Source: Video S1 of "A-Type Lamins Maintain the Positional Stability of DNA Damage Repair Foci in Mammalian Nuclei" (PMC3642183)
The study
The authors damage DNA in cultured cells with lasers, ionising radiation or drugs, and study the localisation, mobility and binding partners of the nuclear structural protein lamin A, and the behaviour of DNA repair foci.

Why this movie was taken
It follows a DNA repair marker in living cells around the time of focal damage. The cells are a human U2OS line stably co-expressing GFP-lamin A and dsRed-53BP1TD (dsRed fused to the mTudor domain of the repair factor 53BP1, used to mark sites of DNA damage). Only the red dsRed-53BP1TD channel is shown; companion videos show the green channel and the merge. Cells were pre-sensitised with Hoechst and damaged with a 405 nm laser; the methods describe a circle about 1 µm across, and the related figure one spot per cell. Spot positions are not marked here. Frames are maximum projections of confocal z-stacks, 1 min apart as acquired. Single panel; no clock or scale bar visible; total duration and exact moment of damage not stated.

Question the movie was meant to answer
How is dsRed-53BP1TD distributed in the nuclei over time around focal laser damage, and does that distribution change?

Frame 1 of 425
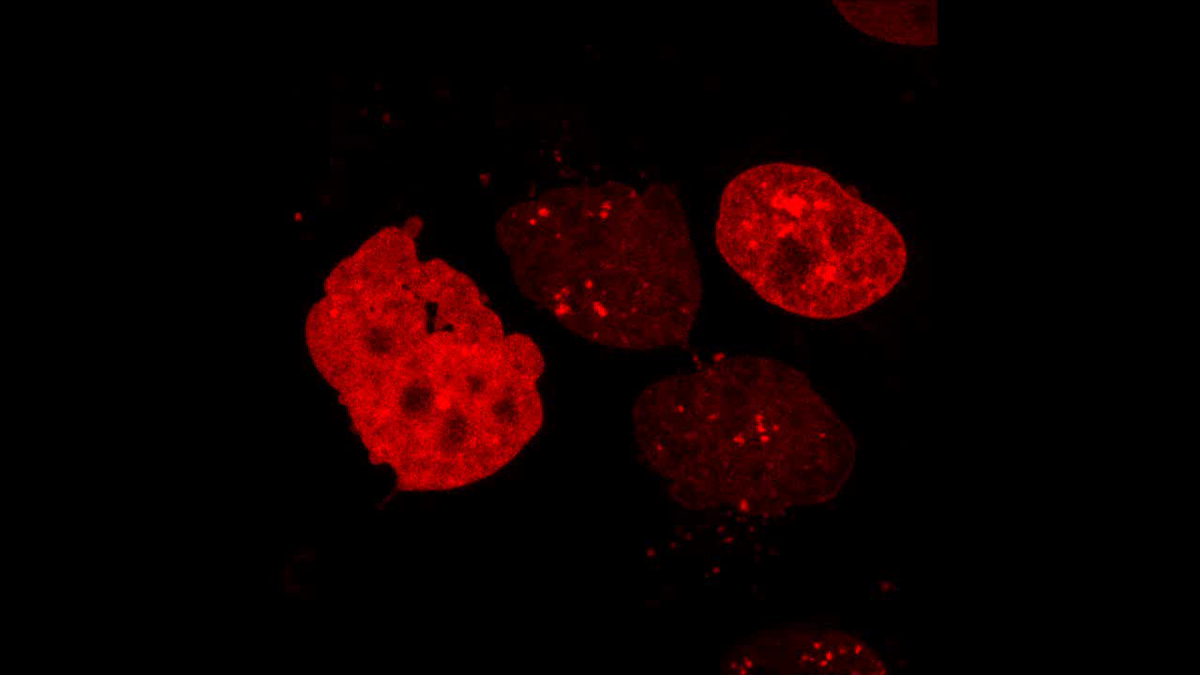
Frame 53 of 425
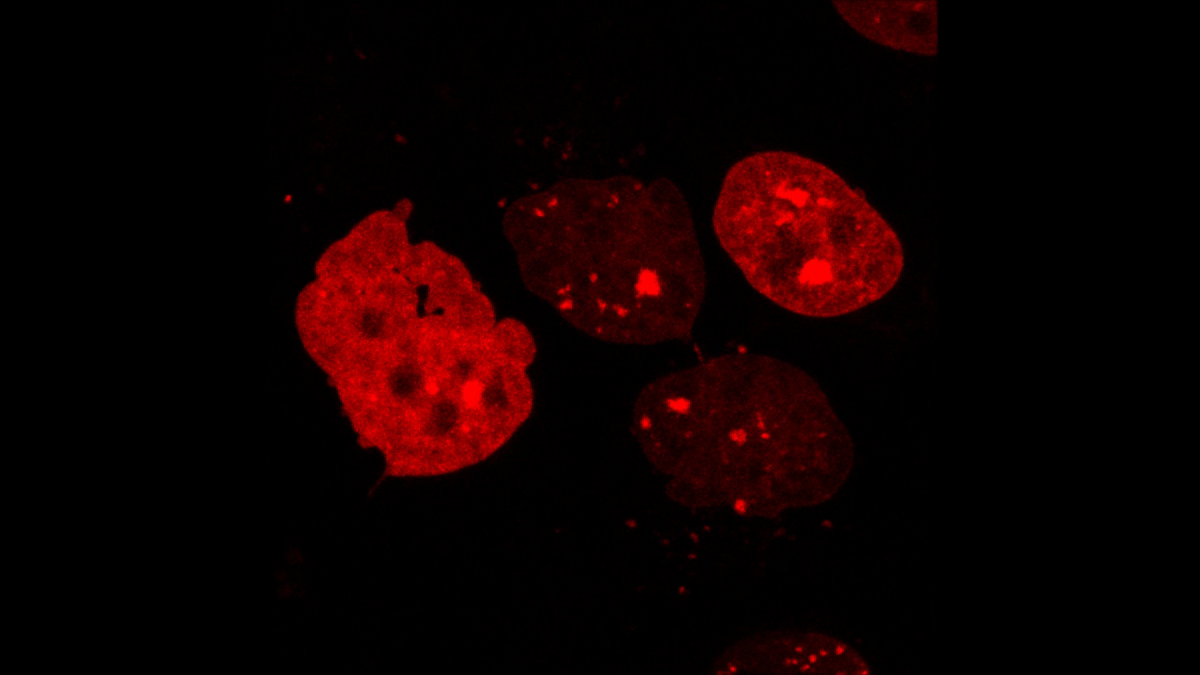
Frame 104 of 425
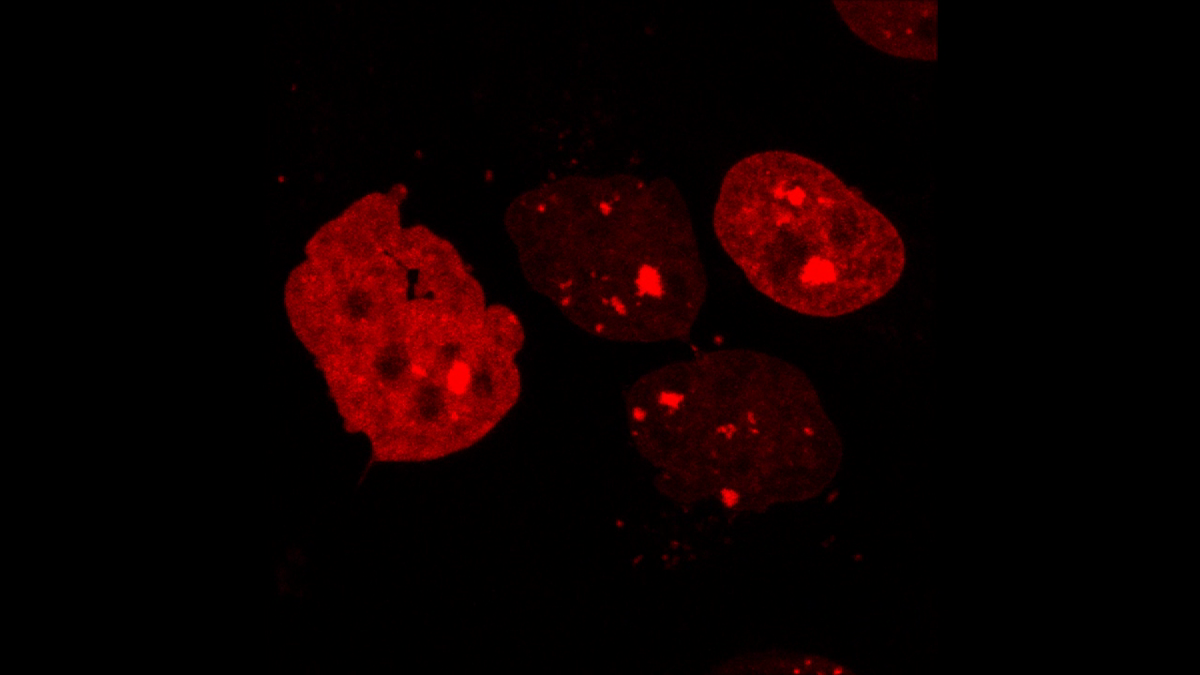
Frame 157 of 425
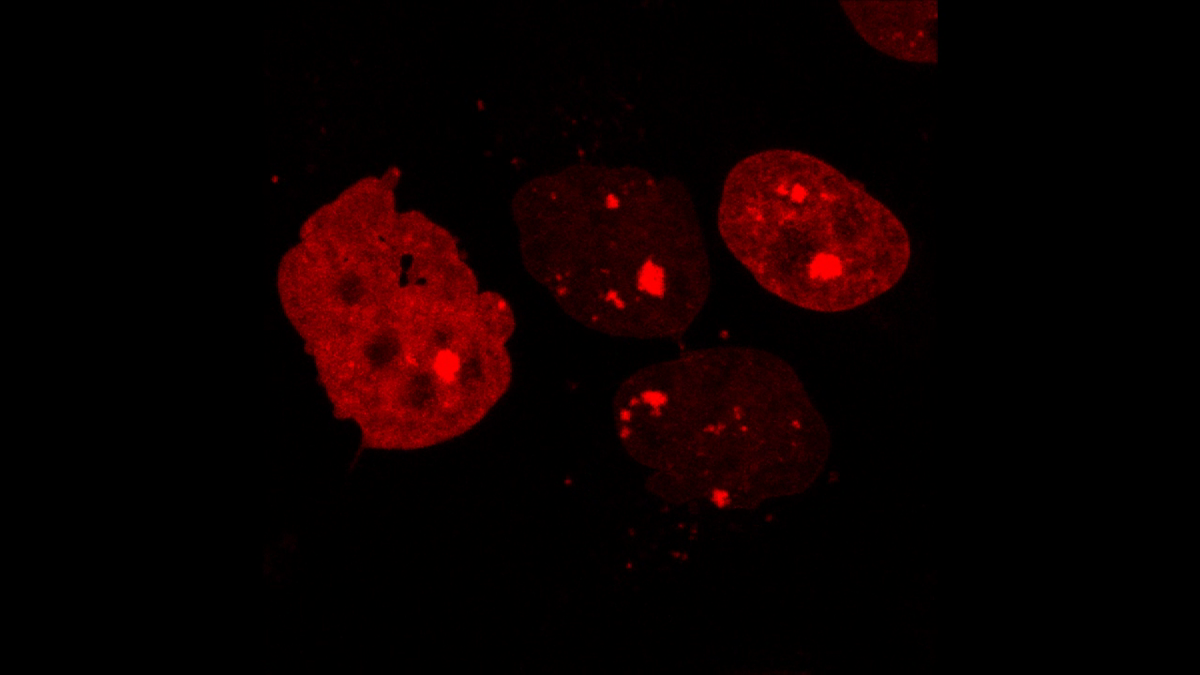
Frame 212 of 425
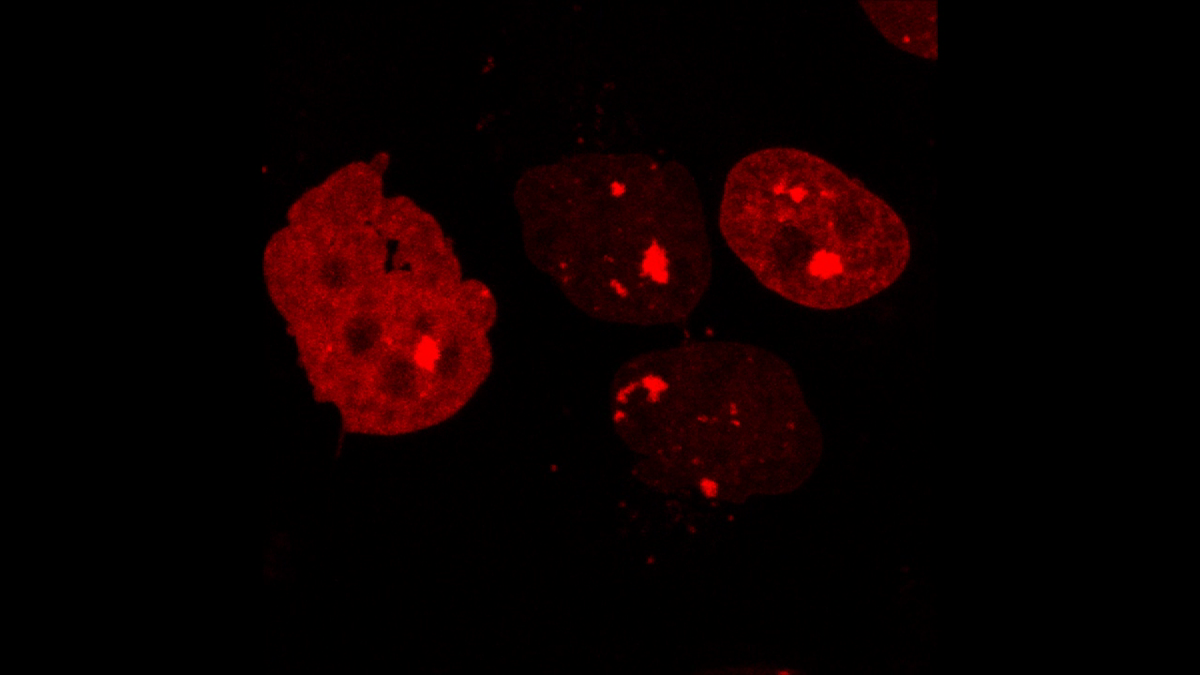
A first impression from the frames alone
Thin reporter-bearing strand with puncta persists between two dim nuclei. Seen: a thin strand and beads lie between a pointed corner of the upper dim nucleus and the lower dim nucleus from frame 1. The strand becomes faint, but beads remain in the gap to the end. The two nuclei have similarly weak reporter pools, unlike their neighbours. Inference: they may be sister nuclei joined by a chromatin bridge or envelope tether. Bridges are known sources of DNA damage, so this could contribute to their many starting foci. Chance cytoplasmic aggregates between neighbours are possible.

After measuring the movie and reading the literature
Beaded thread joins two look-alike neighbouring nuclei
In one pair of look-alike neighbouring nuclei, probably daughters of one division, a thin beaded thread carrying a DNA-repair reporter persists between them for about 99 minutes, and each nucleus has its densest peripheral patch of lamin A beneath the point where the thread attaches.

The decisive test, a DNA image of the thread, cannot be run: none was released for these cells, and no mitosis was filmed. What follows rests on one pair of nuclei in one field.

The thread is real. A beaded red line joins a pointed corner of the upper dim nucleus to the lower one from first frame to last. The file repeats frames, so this is about 99 one-minute time points. It outshines all other windows of the gap in 92 of 99. Its fading is mostly bleaching, with about a quarter of extra loss late on. The first reader's 'beads' are two things: one held on the thread, and a brighter free particle that wanders over four times faster.

The two nuclei nearly match in area and in both reporters, unlike the other two whole nuclei. The lamin A movie adds a second sign. In a broad peripheral band the densest sector of each nucleus sits at the attachment in 95 of 99 time points, and on the faces they turn to other neighbours in 0 of 99, including one equally near. This weakens on inspection. In a thin rim the upper nucleus still scores 93 of 99 but the lower only 37, so its patch is beneath the rim. An unbridged nucleus has a patch just as strong, elsewhere, and Fig 2Fi shows another large internal patch with no thread. Position, not strength, is unusual, and the test was chosen after seeing the image.

I think these are probably sister nuclei held by a bridge, most likely chromatin because the reporter binds damaged chromatin. But red particles also occur in the cytoplasm, and lamin A on the thread is about bleed-through level. A lamin-poor chromatin bridge would look like this; so would a remnant of cell division. Tension is untested.

The idea that the bridge explains the starting foci is not supported: 10 and 11 in the pair, 19 and 4 in the others. The laser did not make the thread, which is there at the start and away from the marked spots.

The paper shows these nuclei in Fig 1B and does not mention the thread. Persistent interphase bridges are well known, and bridged nuclei are known to be deformed, with lamin A lines and LINC proteins at the bridge base. This is a new example of a known structure. What is left as new is the time-course of a lamin A patch under both attachments, in one pair of cells overexpressing lamin A. Hoechst imaging, or filming from mitosis, would settle it.

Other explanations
1. Midbody or intercellular-canal remnant with reporter aggregates, no DNA: about 20%. For: free red puncta are common in these cells' cytoplasm, and the thread's green is close to theirs. Against: the thread enters a drawn-out nuclear corner, with a lamin patch on both sides. It would still make the nuclei sisters.
2. Nuclear-envelope or membrane tether without DNA: about 12%. For: envelope geometry. Against: lamin on the thread is weak to absent; no membrane marker.
3. Chance cytoplasmic aggregates: about 5%. Against: one fixed track for about 99 min while a real free bead beside it wanders over four times faster.
4. Optical halo or projection artefact: under 3%. The thread outshines both interiors and the rest of the gap. Projection may, however, place the lower nucleus's deeper patch under the attachment.
5. Laser-caused: unlikely; present at the first frame, and the damage circles are elsewhere.

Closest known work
Nearest: PMC12528419 (opened by keyword): nuclei joined by chromatin bridges are deformed along the bridge, show 'nuclear lines' of Sun1, Sun2 and lamin A, and concentrate Sun1/2-Nesprin-2 at the bridge base; it also examines lamin A overexpression. Differs: cytokinesis cells; base enrichment in the passages read is for LINC proteins, not lamin A.
PMC7347108 (opened): bridges persist for many hours into interphase and share an envelope defect with micronuclei. Differs: induced bridges, followed to breakage.
PMC10131833 (opened): LAP2-coated interphase bridges with gammaH2AX; 53BP1 bodies scored in G1 nuclei, not on the bridge in what I read.
PMC7652394 (opened): DNA bridge between two interphase nuclei.
PMC11446916 (opened): emerin marks bridges; emerin-rich micronuclei from them lack lamin A/C.
PMC12940321 (opened): review.
Left as new: only the time-course of a lamin A patch under both attachment points in one living pair, and reporter beads on the thread.

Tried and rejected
Paired 'lamin caps' at the rim: narrowed, because the thin-rim test fails for the lower nucleus (37 of 99) and unbridged nuclei have equally strong patches elsewhere. Lamin A on the thread: the kymograph green track (16-35 against about 4) is nearly all background and bleed-through. Excess starting foci: depends on cut-off. Breakage late in the movie: the reference point jumped; the bead is still there. Fading as bleaching alone: corrected, thread-to-nucleus ratio falls 2.70 to 1.96. S4 nucleus as control (maximum 1.09-1.18 times median) used a different magnification and band, so not relied on. The left nucleus gave no valid sector values. Searches for lamins or 53BP1 on bridges gave no direct match.

